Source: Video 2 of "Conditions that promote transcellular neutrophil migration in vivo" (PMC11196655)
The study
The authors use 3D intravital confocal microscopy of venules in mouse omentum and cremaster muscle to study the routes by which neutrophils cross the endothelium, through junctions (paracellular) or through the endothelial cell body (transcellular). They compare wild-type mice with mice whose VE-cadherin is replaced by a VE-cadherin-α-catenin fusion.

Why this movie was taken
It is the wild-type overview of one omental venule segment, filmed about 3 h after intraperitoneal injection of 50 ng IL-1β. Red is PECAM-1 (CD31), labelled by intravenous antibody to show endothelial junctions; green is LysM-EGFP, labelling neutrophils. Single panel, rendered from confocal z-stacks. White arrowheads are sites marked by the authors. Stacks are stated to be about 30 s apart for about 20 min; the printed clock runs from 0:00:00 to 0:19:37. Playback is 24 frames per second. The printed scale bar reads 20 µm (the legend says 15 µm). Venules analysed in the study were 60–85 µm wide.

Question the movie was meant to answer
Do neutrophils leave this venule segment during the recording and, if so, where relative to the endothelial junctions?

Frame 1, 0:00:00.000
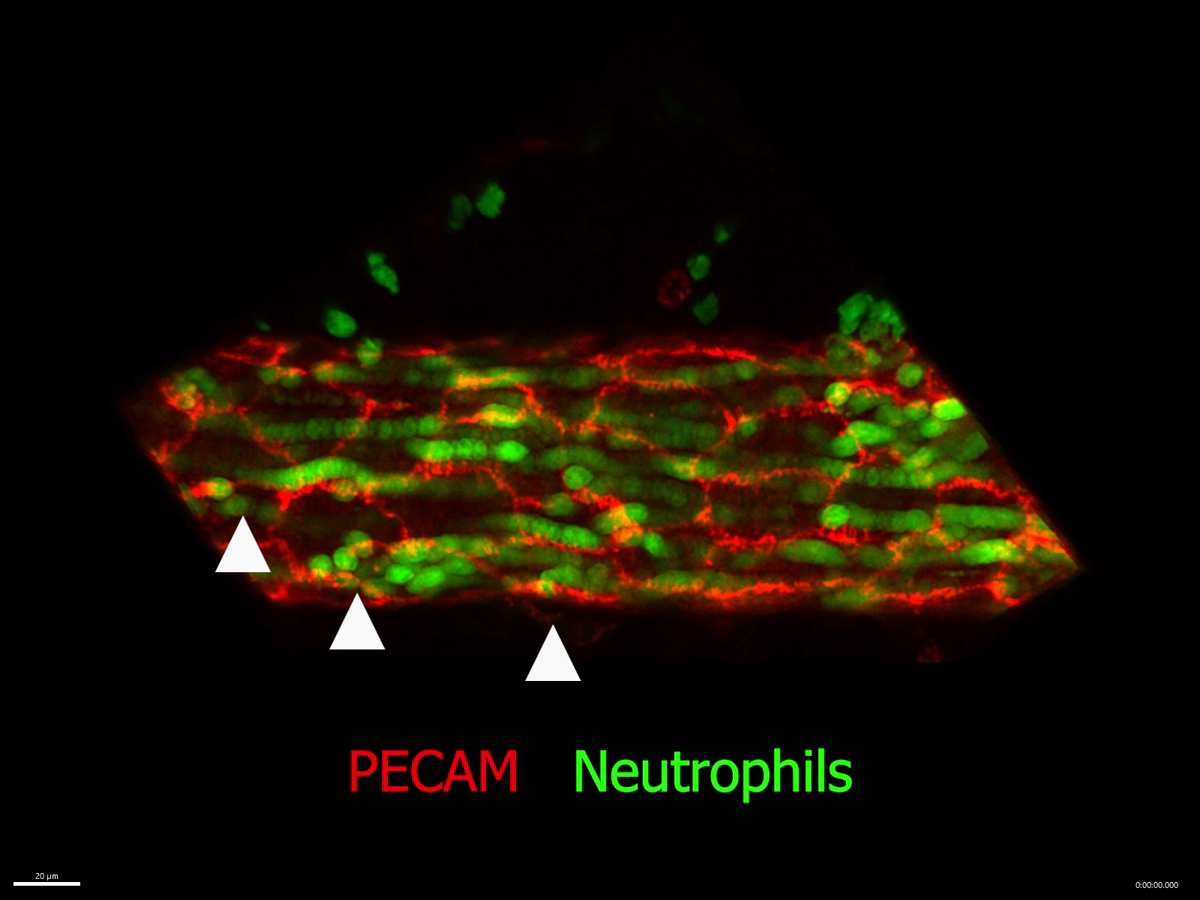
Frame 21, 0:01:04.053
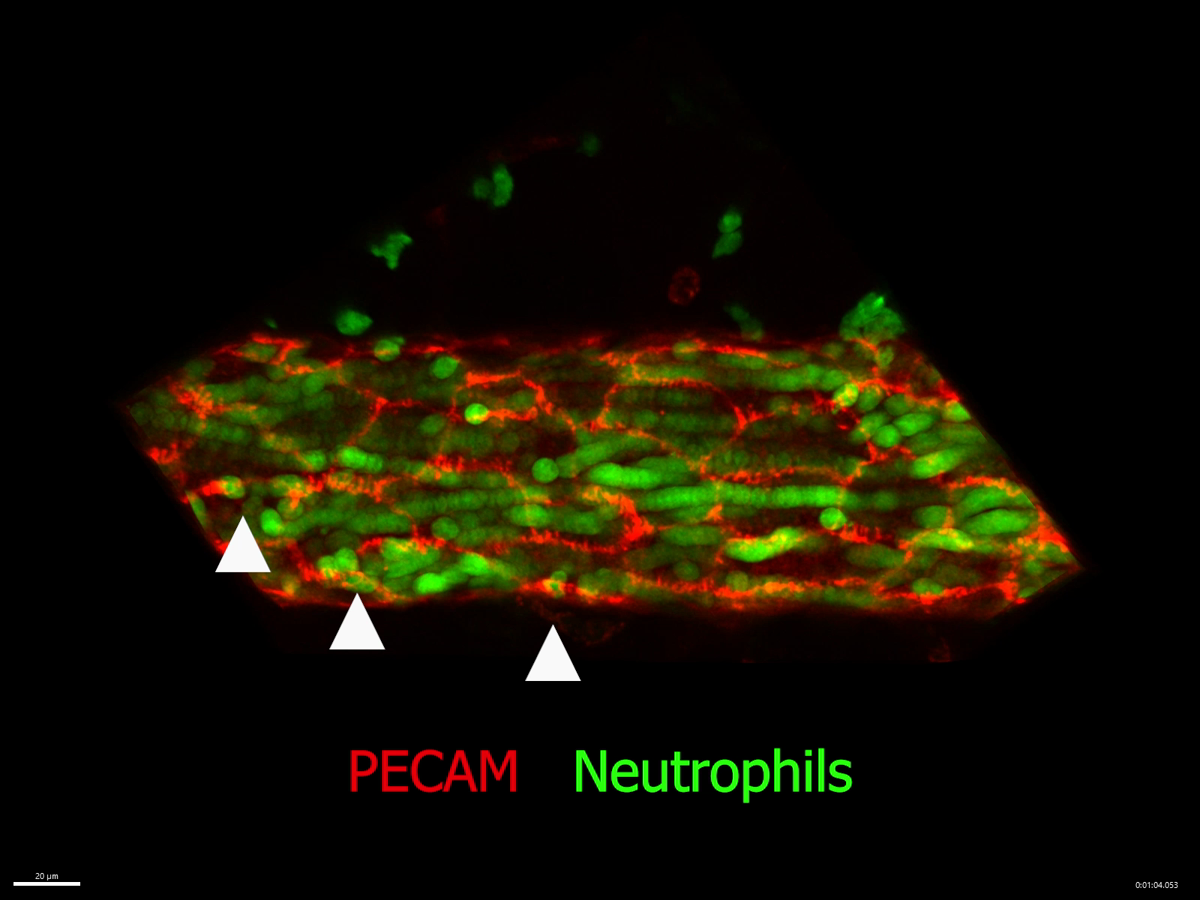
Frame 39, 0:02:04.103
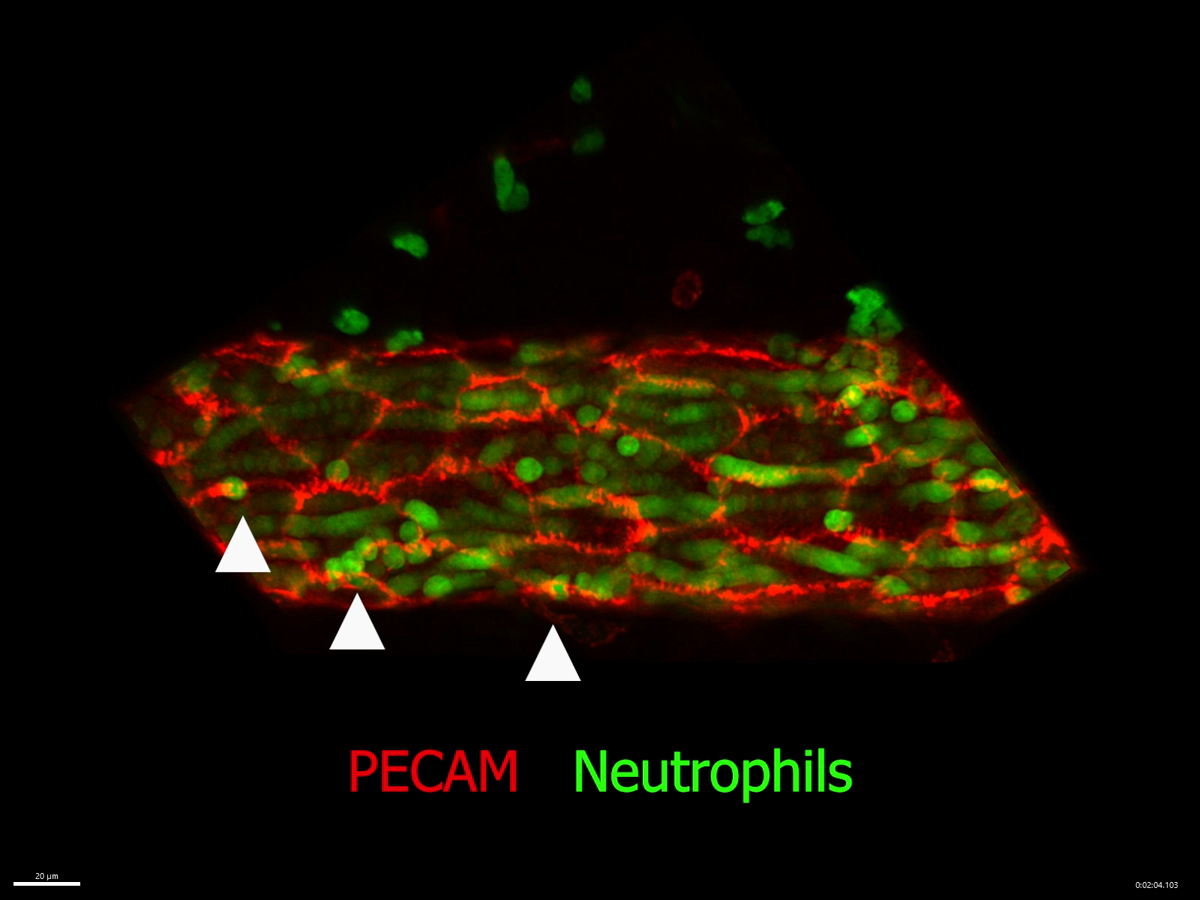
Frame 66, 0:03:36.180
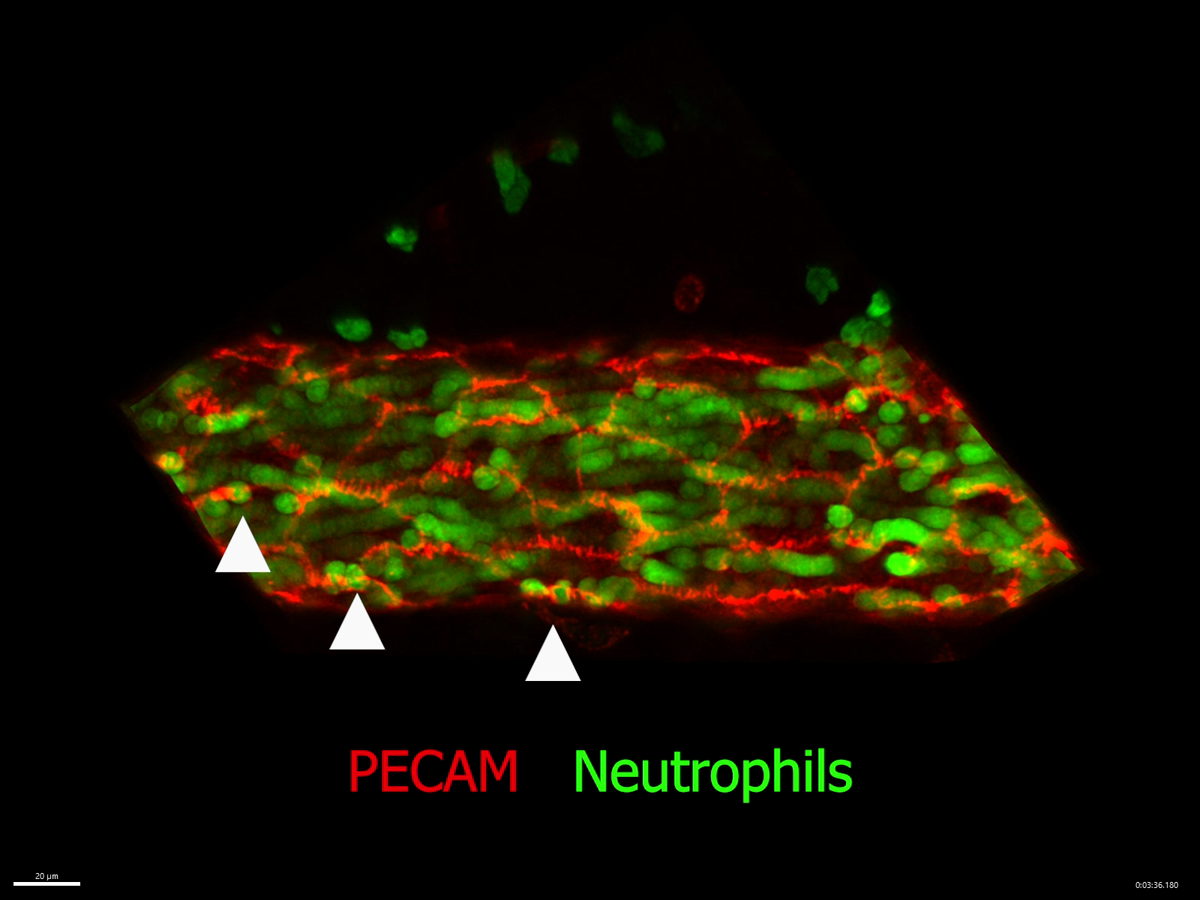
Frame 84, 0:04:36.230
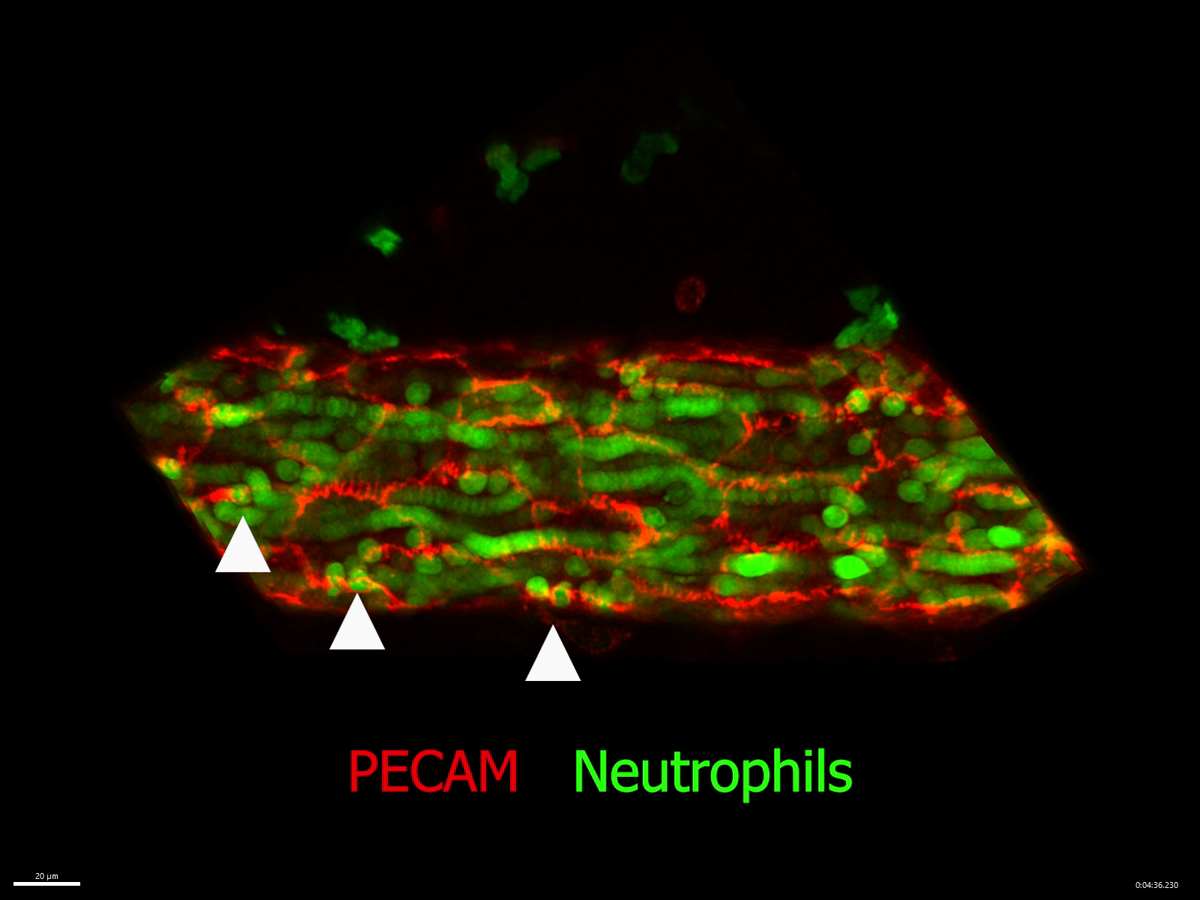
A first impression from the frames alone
One junctional pore stays open or repeatedly re-forms for almost the whole recording beside pores that seal within minutes. A PECAM-1 ring around a LysM-EGFP focus is present here from the start. It widens to about 3-4 µm, narrows by about 14:30, is seen again around 18:00 and is down to about 1 µm at the end. The pore about 9 µm away opens at about 5:30 and seals by 11:08. From other work, a single junctional passage usually takes minutes. Either one neutrophil is stalled here, or one junction serves several cells in turn. The waxing and waning, with flattened bodies on both sides along the outer edge, mildly favours reuse (inference).

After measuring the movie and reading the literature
Neighbouring junction gaps open as an older closes
At one spot in the wall of a mouse blood vessel, a green-filled gap seen for nearly 15 minutes closed while a second gap opened under 3 µm away, so what looked like one very long-lived passage is two neighbouring ones; how many white blood cells used them is not known.

When a neutrophil squeezes between endothelial cells it parts the PECAM-1 seam, leaving a dark hole with a bright rim and green inside. The first reader saw one such hole for nearly 20 minutes and asked whether one cell was stalled or several used it in turn.

The movie cannot settle that: it is a projection, with no cell label, and I could trace no complete crossing through this site. What it does show is where the holes are. In the PECAM-only twin, a hole is found in all of the first 29 of 39 stacks, 0:00 to 14:32, growing from about 1.3 to 3.0 µm and shrinking again. Its sideways shift in the first four stacks means that identity there is inferred. The neighbour, 8.8 µm away, lasts about 8 minutes (16 stacks), opening earlier than reported.

It is not one pore throughout. At about 15:04 two holes coexist, 2.7 µm apart with a red septum; the left one was already faintly present in the two preceding stacks. A small seam hole nearby barely moves, so drift does not explain the jump. The left hole fills the last ten stacks and is the one 'seen again' at 18:00.

Who passed through is inferred. Green signal in the first pore is steady in 28 of 29 stacks, and a cap wrapped by a PECAM arc stays beside it, like the arc in the authors' Figure 2; that mildly favours one slow cell. Against it, pore and rim signals dip at about 7:00 as a dim body crosses, and neutrophils vary too little in brightness to reveal a swap. A round neutrophil beside the second pore appears to shrink as that pore opens, but not steadily, and it then merges with its neighbours. The flattened bodies along the outer edge do not discriminate.

Duration should not be over-read either. Three other pores in this venule lasted about 5-6 minutes or more, but an unarrowed seam hole is detected in 14 stacks, and another arrowed neutrophil sits on its junction for 9-10 minutes. None of the four other movies is an independent repeat.

The paper arrows the site as paracellular and calls opening reversible; the text I read gives no pore durations or reuse. Fig. 3 was not opened. Hot spots, repeated use of one pore and pores that stay open are already described in PMC8459396.

Verdict: a real long-lived opening misread as a single 20-minute pore. Two neighbouring openings are shown at one site; two cells are possible but unproven.

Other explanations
1. One pore open or re-forming for the whole 20 min: against, two coexisting holes with a septum at frame 271, negligible local drift. About 0.08.
2. Several neutrophils in turn through P1 before 15 min: for, the dip and dim body at about 7:00, the early x shift, uninformative EGFP. Against, no closure in 29 stacks, no departure seen. The flattened outer bodies do not discriminate: first clear at frames 112-139 mainly beyond P2. About 0.4.
3. P1 and P1' serve one neutrophil re-routing, or are one opening split by a junctional strand: for, same cell mass, 2.7 µm apart, overlapping in time; against, a separate body appears to shrink at P1'. About 0.3.
4. Projection overlap: against, dark rimmed holes persist and the red image is the same with or without green (correlation 0.997-0.999). Not excluded without z for which cell fills them. About 0.04.
Rivals 2 and 3 concern the cells and are not exclusive of the two-opening result.

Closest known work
Nearest, PMC8459396 (opened): intravital imaging of mouse cremaster venules with PECAM-1 labelled in vivo. Hot spots are defined as 2 or more neutrophils through the same pore/junction; up to 8 pass one pore in Atg5-deficient endothelium; pore opening time is measured, and pores open throughout imaging are excluded from that analysis. Same: long-open pores and repeated use of a junction. Left as new: only one instance, in a wild-type omental venule after IL-1β, of a second pore opening 2.7 µm from a closing one.
Also opened: PMC6303217 (PECAM entry pores, aborted crossing), PMC8437435 (junctional membrane protrusions as hot spots, PECAM-rich protrusions around neutrophils in vivo), PMC10407253 (first neutrophils prime later ones). Abstracts only: PMC4737874, PMC9827561, PMC4504024.

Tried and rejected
EGFP as an identity tag: too little spread between cells. Renderer occlusion for the frame-129 dip: red is almost unchanged without green; motion during the stack is not excluded. Left arrowhead site (A): inspected by eye only, a bright neutrophil sits on the junction to about 9-10 min and the authors' arrow stays to at least frame 192, so long occupancy may not be special to P1. Automatic hole detection in Suppl. 5 merged the close pair, so those durations are visual. Abluminal passage counts abandoned: origins cannot be traced in a projection. An earlier idea of handover within one stack interval is withdrawn: the left-hand dip starts by frame 253.

